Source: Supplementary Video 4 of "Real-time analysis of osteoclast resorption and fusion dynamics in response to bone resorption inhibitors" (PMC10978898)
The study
The authors film human osteoclasts (OCs), differentiated from CD14+ blood monocytes of donors, on bovine cortical bone slices, with or without inhibitors of cathepsin K, a collagen-degrading protease.

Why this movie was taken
It follows individual OCs treated with the active site-directed inhibitor odanacatib (ODN); the legend lists 15 nM and 50 nM, and the opening frame is labelled 15 nM. Green is F-actin (SiR-actin, false colour), which shows the cells and their actin rings; red is rhodamine on the bone surface (collagen); yellow/orange is overlap. Black marks places where labelled surface has been removed, to about 5 µm depth or more. Two panels side by side show different fields, with printed labels giving the authors' own categories. In the last frame the left panel appears to show collagen mainly. Confocal, 10x objective; recordings lasted 72 h with images every 7 or about 21 min; which interval applies here is not stated. No clock or scale bar is visible in the frames supplied. The file may join several clips and repeat frames.

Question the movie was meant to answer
How do individual OCs move, arrange their actin and remove bone surface over time in the presence of ODN?

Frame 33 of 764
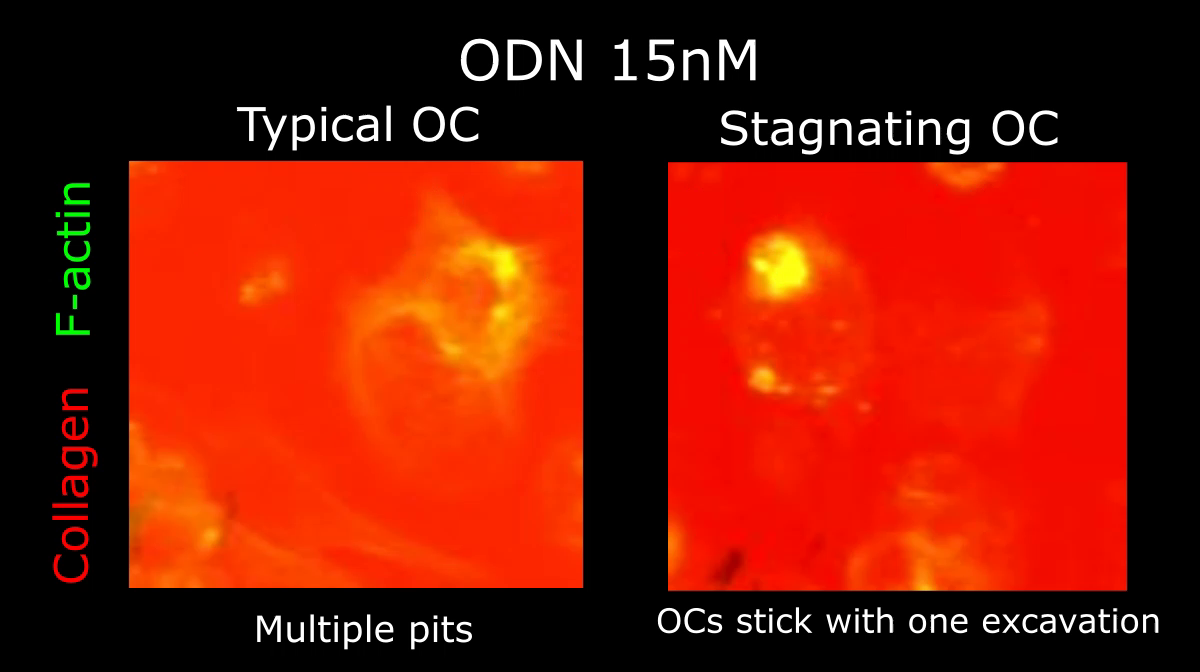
Osteoclasts are multinucleated cells, formed here by fusion of human blood-derived precursors, that dissolve bone beneath themselves. A resorbing osteoclast packs podosomes into an F-actin ring that seals its membrane to the bone; inside the ring, the ruffled border pumps acid to dissolve mineral and releases cathepsin K to digest the exposed collagen. In other work, the balance between these steps shapes the excavation: when collagen removal lags, cells tend to stop and leave a round pit, whereas efficient collagenolysis lets them keep eroding sideways into a trench (PMC7460581). Odanacatib occupies cathepsin K's active site, so this movie asks how partial inhibition alters pitting, movement and actin.

The "typical" osteoclast has already spread and polarised its cytoskeleton, with F-actin in an uneven, ring-like band, densest along one margin, and a thin, weakly labelled sheet extending away from it. In the field labelled "stagnating", the most conspicuous cell concentrates F-actin in one compact patch at the edge of a faint, rounded outline, with small puncta along the opposite side; these are probably podosome clusters. Fainter spread cells share the field, so which of them the label means is not yet clear. Labelled collagen looks intact beneath the conspicuous cells in both fields, so neither has yet removed the surface to a visible depth. Small dark marks near neighbouring cells could be early pits or existing surface defects. The printed outcomes remain to be shown.

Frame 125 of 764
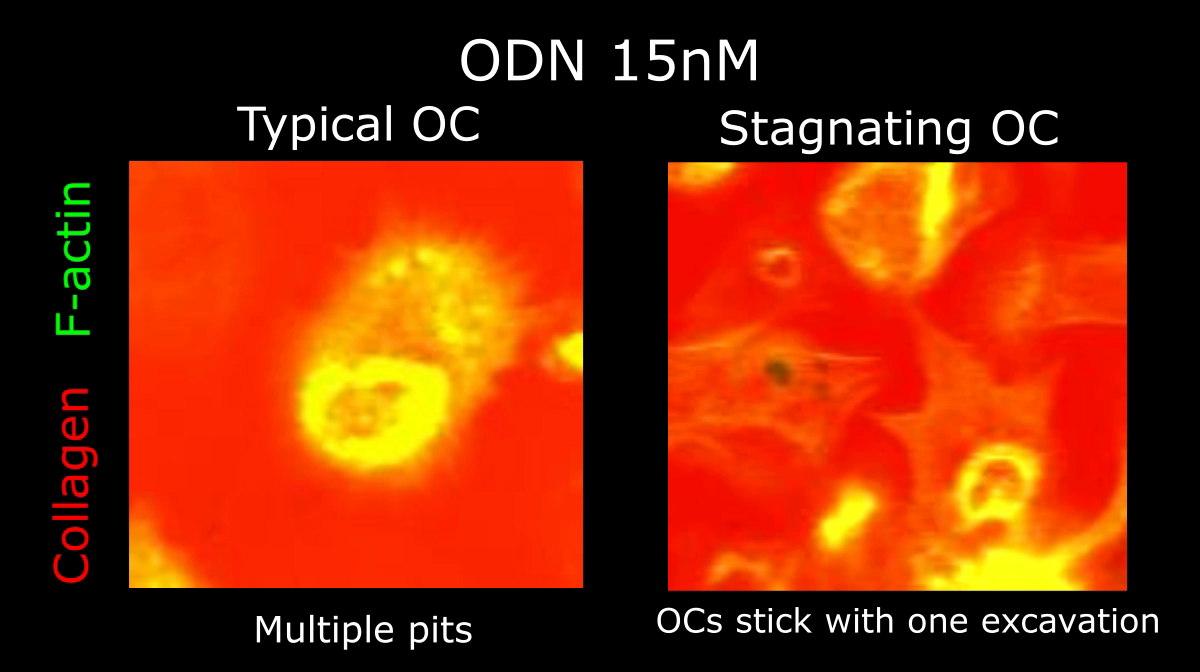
Both fields now show osteoclasts building actin rings, but with different persistence. The typical osteoclast condenses its spread actin into a dense ring whose centre then fills with F-actin. It rebuilds a smaller ring toward one end of the cell, then a large one at the opposite end, and finally returns to the first end, leaving spiky, probably retracting edges each time. In related cultures, actin filling a ring's centre marks the ruffled border (PMC5482982). Here the labelled collagen beneath still looks intact, so these early rings have not yet removed the surface to a visible depth.

In the other field, a spread osteoclast forms a faint actin ring that strengthens in nearly the same place, suggesting stable attachment. In its neighbour, another spread cell, a small ring precedes a round dark spot at about the same site, probably a new pit where acid and residual cathepsin K have removed labelled collagen. The dark marks beside it appeared earlier and may be surface defects. These two anchored cells fit the stagnating label. The elongated, actin-rich cell that crossed the field has left.

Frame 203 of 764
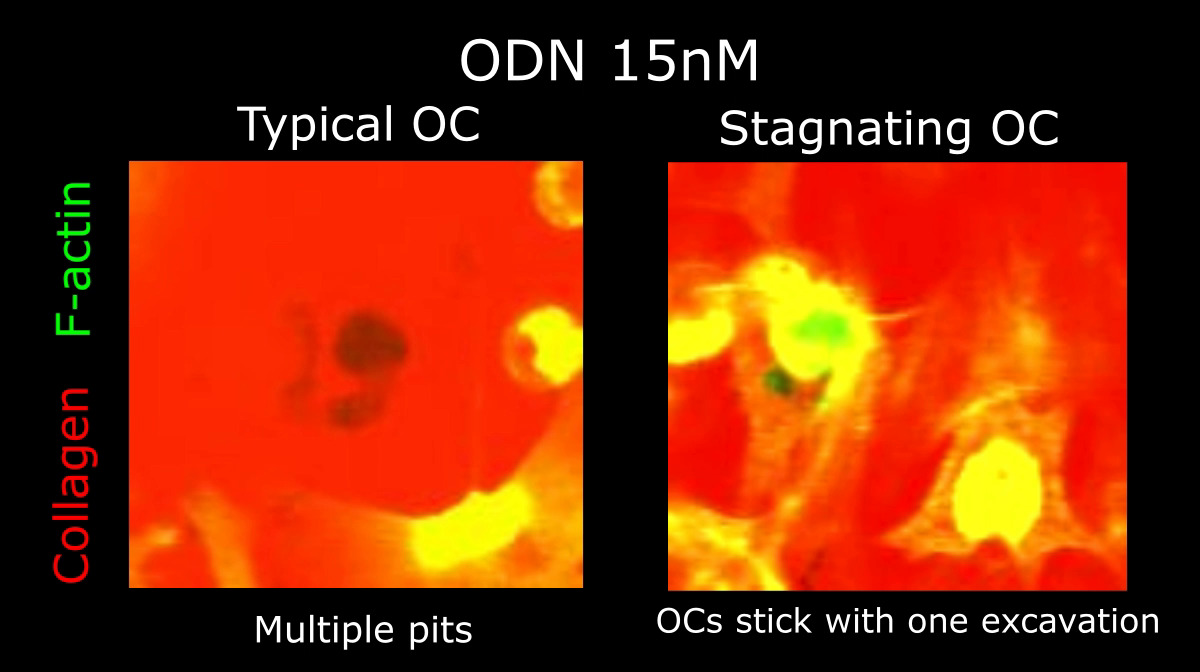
The typical osteoclast has finished several short resorption episodes and moved on. Its actin ring dissolved into a band across the cell, which condensed into a dense cap at the opposite end. As the cap then retreated, trailing thin retraction fibres, it exposed one dark round pit, a shallower patch where the earlier ring stood, and a faint arc beside it. The round pit was absent when only thin actin lay over its site at the start of the interval, so it was probably dug while dense actin covered it. The pits stop growing once uncovered, as expected if acid and protease act only beneath the sealed cell. Separate pits suggest that residual cathepsin K permits excavation but, probably, not continuous trenching. The osteoclast itself now lies just beyond them.

In the other field, the anchored osteoclast's ring thickens into a solid actin mass and stays put, hiding any pit. A wide new ring assembles over the early dark spot, apparently in the same spread cell, and tightens into a thick ring beside it. Its centre then fills with F-actin and loses collagen signal, probably a ruffled border working above freshly removed bone. Both cells are candidates for the stagnating label, although this one has already begun a second excavation.

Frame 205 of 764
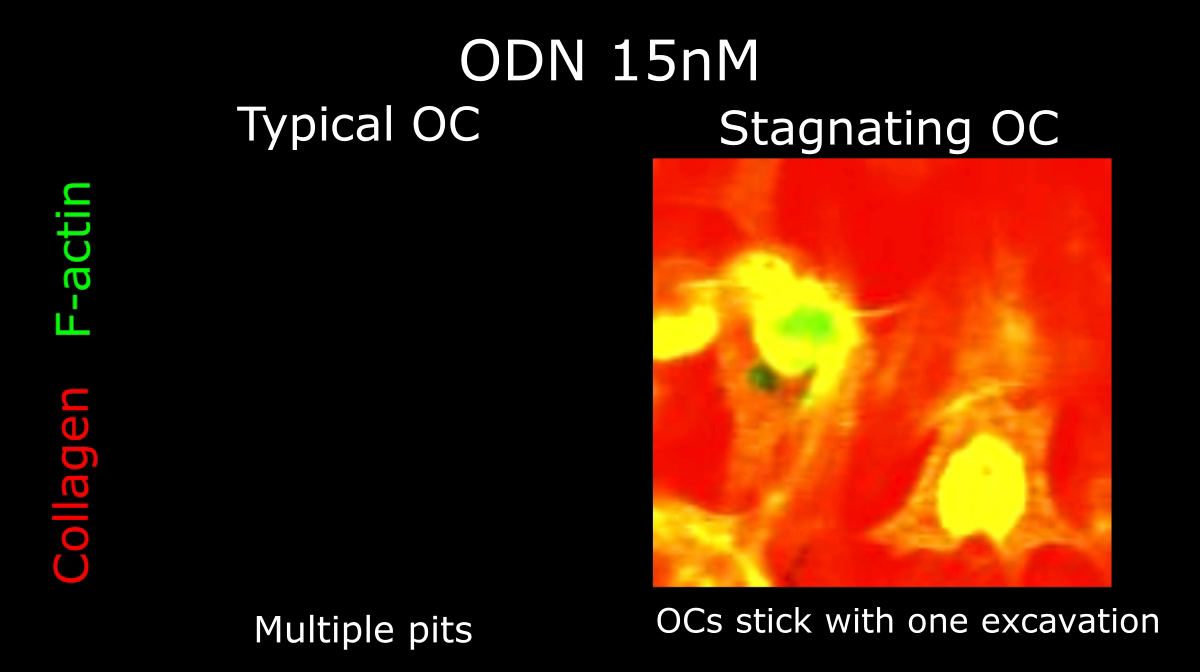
Neither osteoclast in the stagnating field visibly changes its behaviour over this very short interval. One still holds dense F-actin around the collagen-poor, actin-filled centre beside the early dark spot, and its neighbour keeps its compact actin mass within the same spread body. Persistent actin fits continued attachment, but two frames cannot show whether acid and protease are still being released beneath it. The caption speaks of OCs in the plural, so both may qualify as stagnating, although the neighbour's actin still hides any pit.

The typical osteoclast cannot be seen in this frame. Its panel is blank, an editing gap rather than loss of the bone surface, so it says nothing about resorption. When last seen, the cell lay just beyond its separate pits with a dense block of actin facing them.

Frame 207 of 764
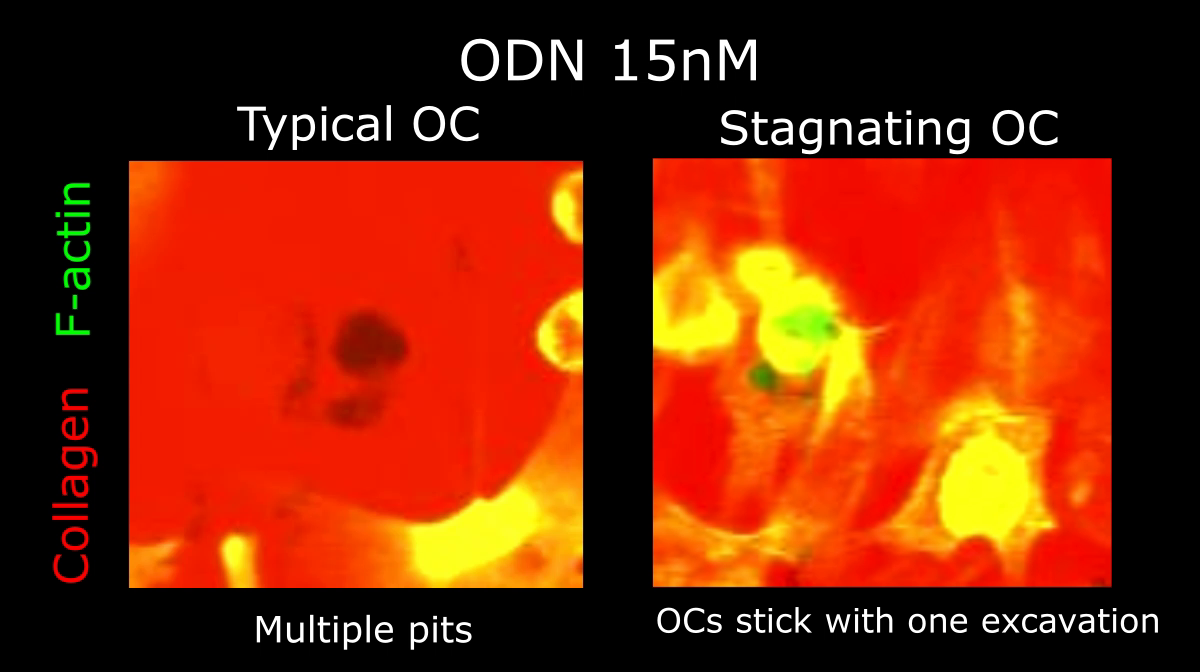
The typical osteoclast has left its excavations behind: a dark round pit, a shallower patch and a faint arc lie in otherwise intact collagen with no actin over them. Their separation fits resorption in discrete episodes rather than one continuous trench. The osteoclast itself still lies just beyond them, with the same dense block of F-actin on its pit-facing side and a thin fibre trailing back toward the pits, so it has stayed in place across the blank frame. No removed surface shows beneath it yet. The pits look slightly darker than before the gap, but the whole panel is displayed darker, so this is not new erosion.

In the other field, both stagnating candidates keep dense actin at their sites. One still covers the collagen-poor centre beside the early dark spot, while actin at its side forms a longer tail, so the actin around it remodels without the cell leaving. Meanwhile, the adjacent cell at the margin changes from a compact actin mass to a hollow outline. It made a similar outline shortly before, so this is probably shape change in a mobile cell rather than a lasting sealing zone.

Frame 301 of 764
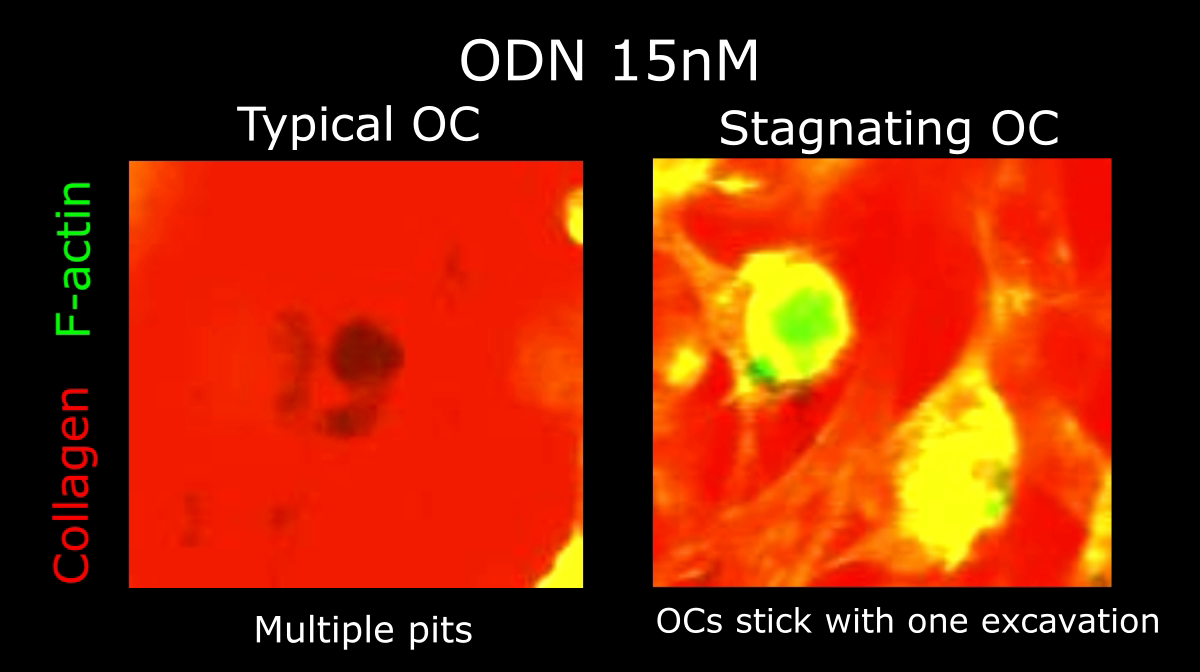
The main stagnating osteoclast keeps resorbing in place: its excavation widens while the cell stays anchored. The collagen-poor, actin-filled centre grows from a small irregular patch into a broad one, covering roughly two-thirds more area. It changes little at first and then expands steadily. Meanwhile the cell draws in its side lobe and tail, and its actin rounds into a thick collar. This fits a stable sealing zone that still contains acid and residual cathepsin K, with ruffled-border actin over the newly lowered floor. Enlargement without departure distinguishes this cell from the typical one.

The second candidate now reveals a small collagen-poor patch at one edge of its actin mass, first faint, then darker. It has probably eroded bone beneath itself, supporting the plural label. The hollow outline in the adjacent marginal cell was short-lived: that cell soon left.

The typical osteoclast withdraws farther from its abandoned pits until only its edge remains in the field, without leaving another visible pit along the way. The round pit it left does not grow. A small rounded cell approaches from the margin, then fades from view, without adding a visible pit.

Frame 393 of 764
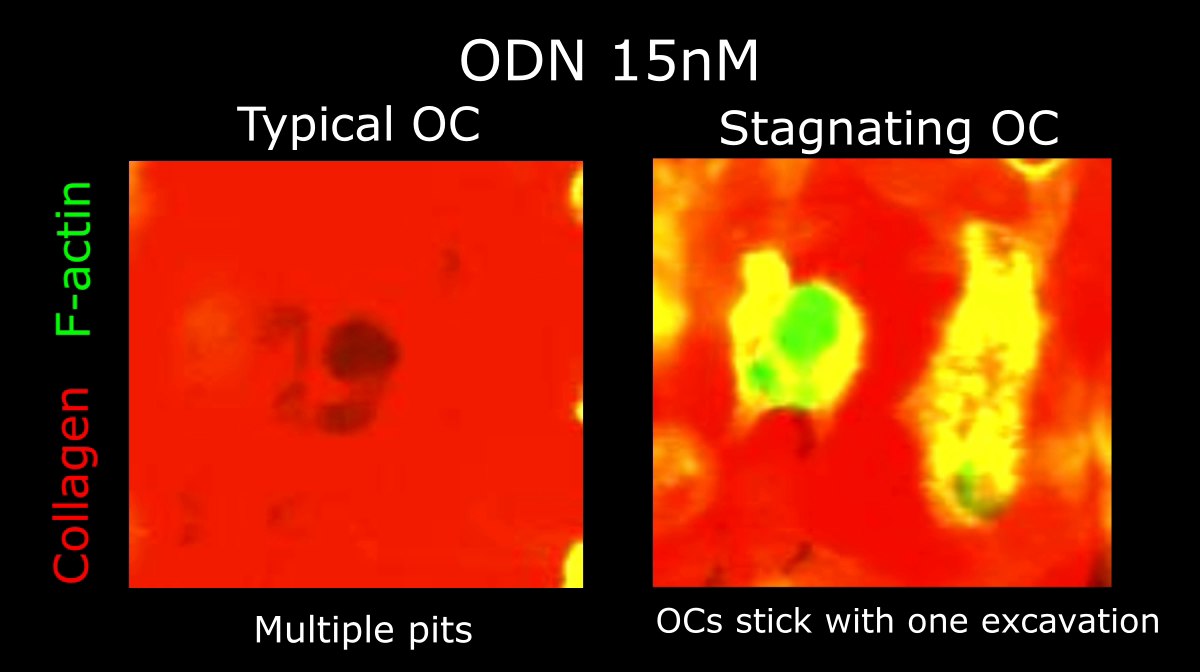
The main stagnating osteoclast goes on enlarging its excavation while remodelling around it. Its collagen-poor centre expands steadily through the whole interval, gaining more than half its area, and becomes smoother in outline and darker. Collagen removal has therefore probably not slowed, although strong actin signal can hide a pit's edge, so some of the widening may be exposure. The actin collar remains closed, but the cell's thin side sheet fills with dense actin late in the interval. As this happens, the early dark spot gains F-actin and becomes enclosed within the cell. This probably reflects cell extension over an existing pit rather than a move to fresh bone, and the spot itself does not widen.

The second candidate is less fixed than it looked: its actin-rich body elongates away from its small pit, which holds its place on the bone and ends up beneath the cell's trailing end. Actin briefly obscures the pit, which then reappears broader, suggesting further erosion or simply better exposure. The cell has not left it.

The typical osteoclast's round pit still does not grow, consistent with resorption requiring a sealed cell overhead. The faint arc broadens and thins again as a small, weakly labelled cell drifts nearby, so its changing outline is probably optical.

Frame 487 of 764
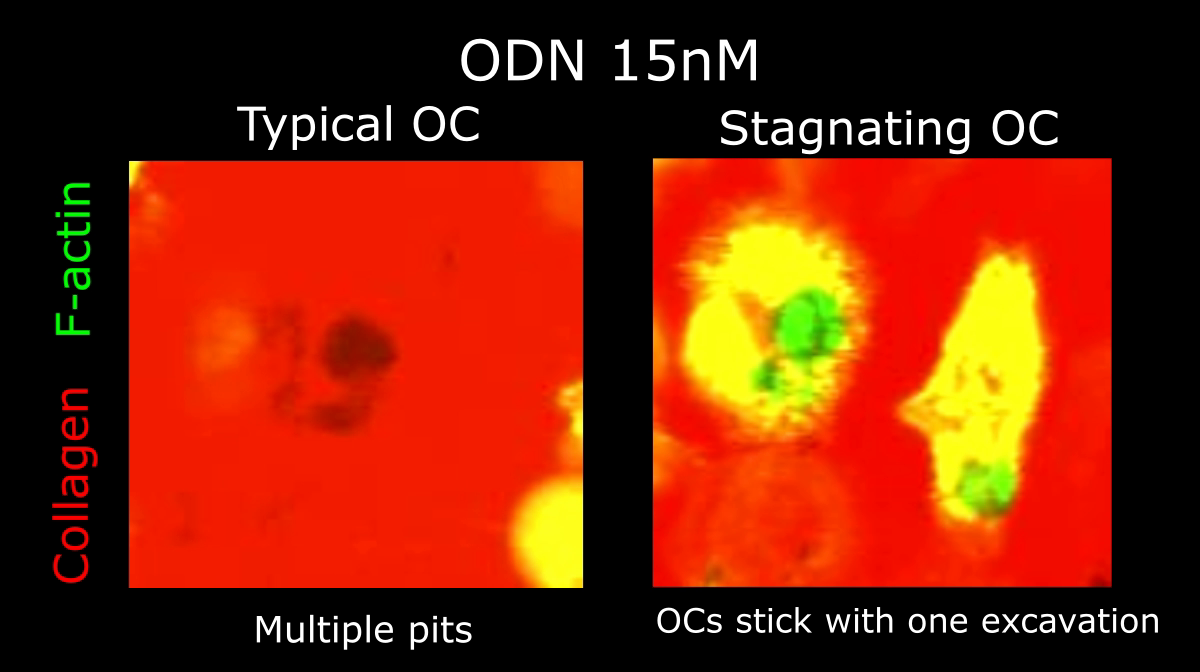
Both stagnating osteoclasts hold on to their existing excavations, even as the main one changes shape markedly. Actin-rich material, either its own lobe or a neighbouring cell, gathers over its upper side and briefly hides much of the collagen-poor centre. The centre then reappears in the same place, about a fifth larger than at the start of the interval, and from then on its width levels off. The body ends up much broader and frayed at its edge, with a dense side lobe, and its neat collar is lost. Fusion with a neighbour or simple overlap could explain this; membranes are not labelled. Actin over the pit floor turns patchy, so the ruffled border there may be reorganising as lateral erosion slows.

The second osteoclast stays anchored at its small pit while its far end tapers. A rounded cell touches it beside the pit and is then no longer distinct, having left or possibly fused. The pit finally gains F-actin and looks clearly broader, suggesting renewed engagement and probably some erosion.

The typical osteoclast's round pit remains unchanged. The faint arc beside it darkens and broadens while a small, weakly labelled cell lies next to it, then thins back, so no lasting erosion is shown. A large actin-rich cell enters at the margin without reaching the pits.

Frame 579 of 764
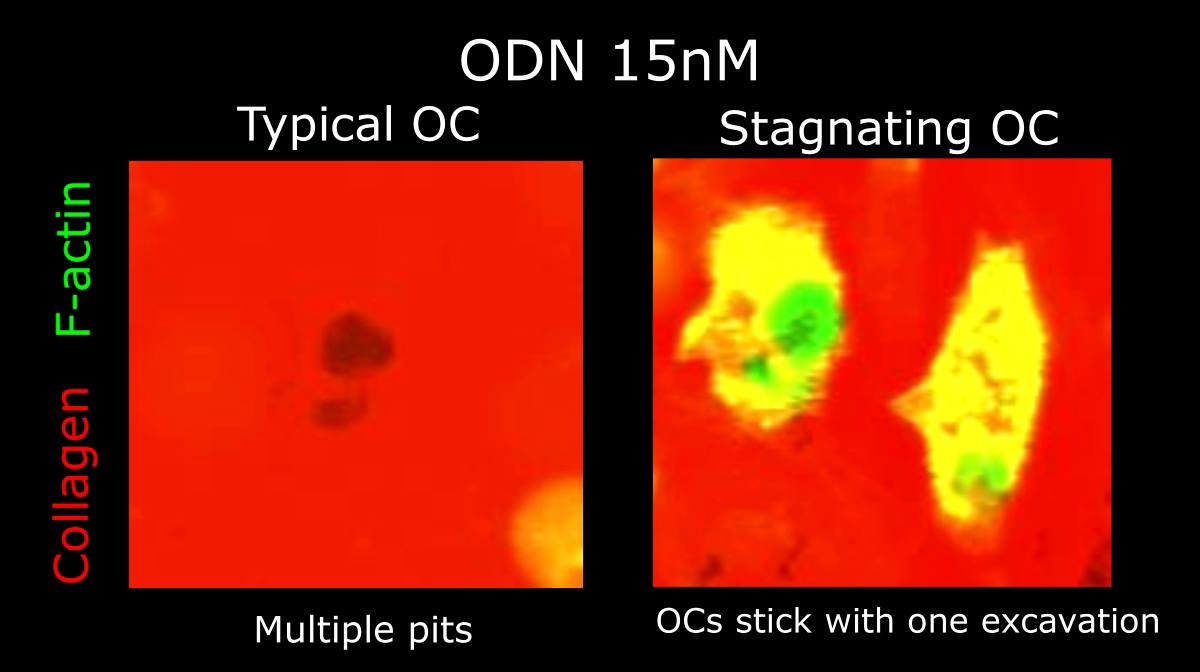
Both stagnating osteoclasts stay committed to their excavations, and most of the change is now in their peripheral actin. The main cell's dense side lobe quickly thins to a weak sheet, briefly returns, then shrinks to a pointed edge while its frayed margin draws in. Such reversibility suggests actin turnover or passing contact with a neighbour, and gives no added support for fusion. Its collagen-poor centre stays enclosed and grows little, if at all, so lateral erosion is at most slow; deepening beneath the actin cannot be judged.

The second osteoclast holds its tapered shape and its pit, as gaps open in the actin across its mid-body, probably local podosome loss. A small rounded cell touches it and disappears. Actin over the pit fluctuates, without clear enlargement.

The typical osteoclast's darkest pits persist. The faint arc and shallow marks vanish as nearby cells dim, so a focus shift is likelier than bone repair.

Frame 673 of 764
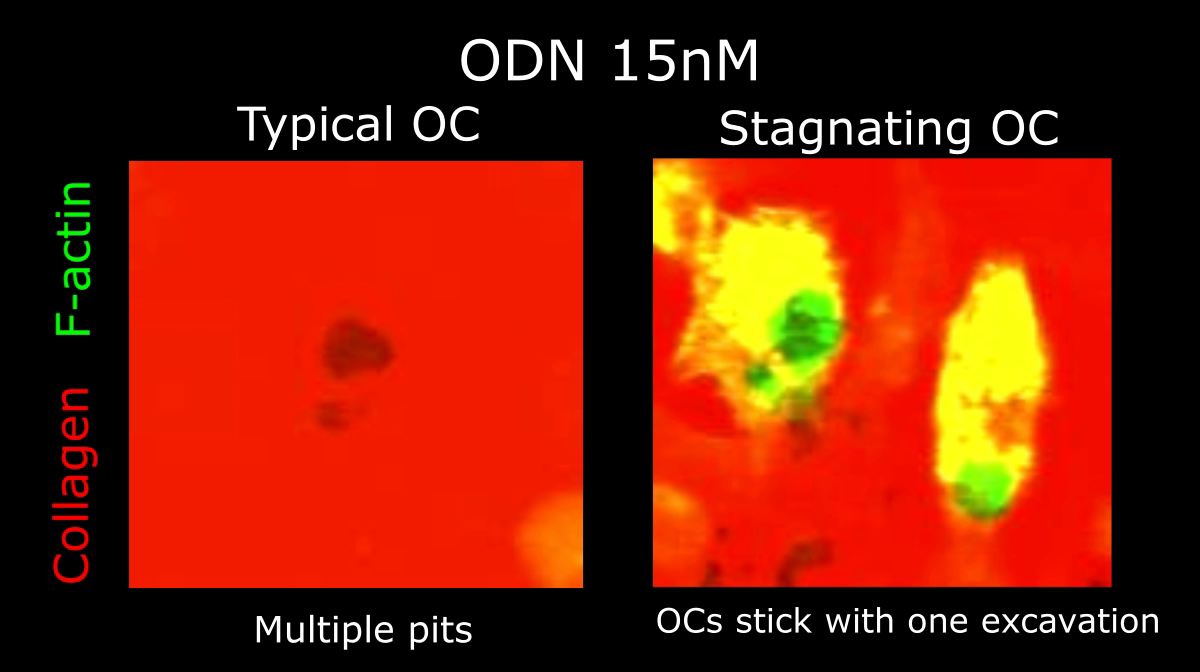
Both stagnating osteoclasts still hold their original excavations while rearranging the rest of their bodies. The second cell withdraws the actin-rich rim beyond its pit, so the pit comes to lie at the cell's very end. F-actin fills its darkened lower part unevenly, and by now covers it as a compact, rounded patch. This probably reflects renewed ruffled-border actin or adhesion on the pit floor. The collagen-poor area looks rounder and slightly larger, but better exposure as the overlying rim withdraws could explain that as well as erosion. Its side projection swells and recedes repeatedly, then disappears, while the mid-body gaps merge into one actin-poor area.

The main cell's actin briefly covers its pit more evenly, then thins in the centre without widening of the pit. In related cultures central F-actin marks the ruffled border (PMC5482982), so this patchiness probably reflects its remodelling or partial withdrawal rather than lateral erosion. Its lower margin frays and weakens over a dark patch that may be older surface damage, while an actin-rich neighbour arrives at its opposite side.

The typical osteoclast's pits remain uncovered and do not grow; the smaller one's fading is probably optical.

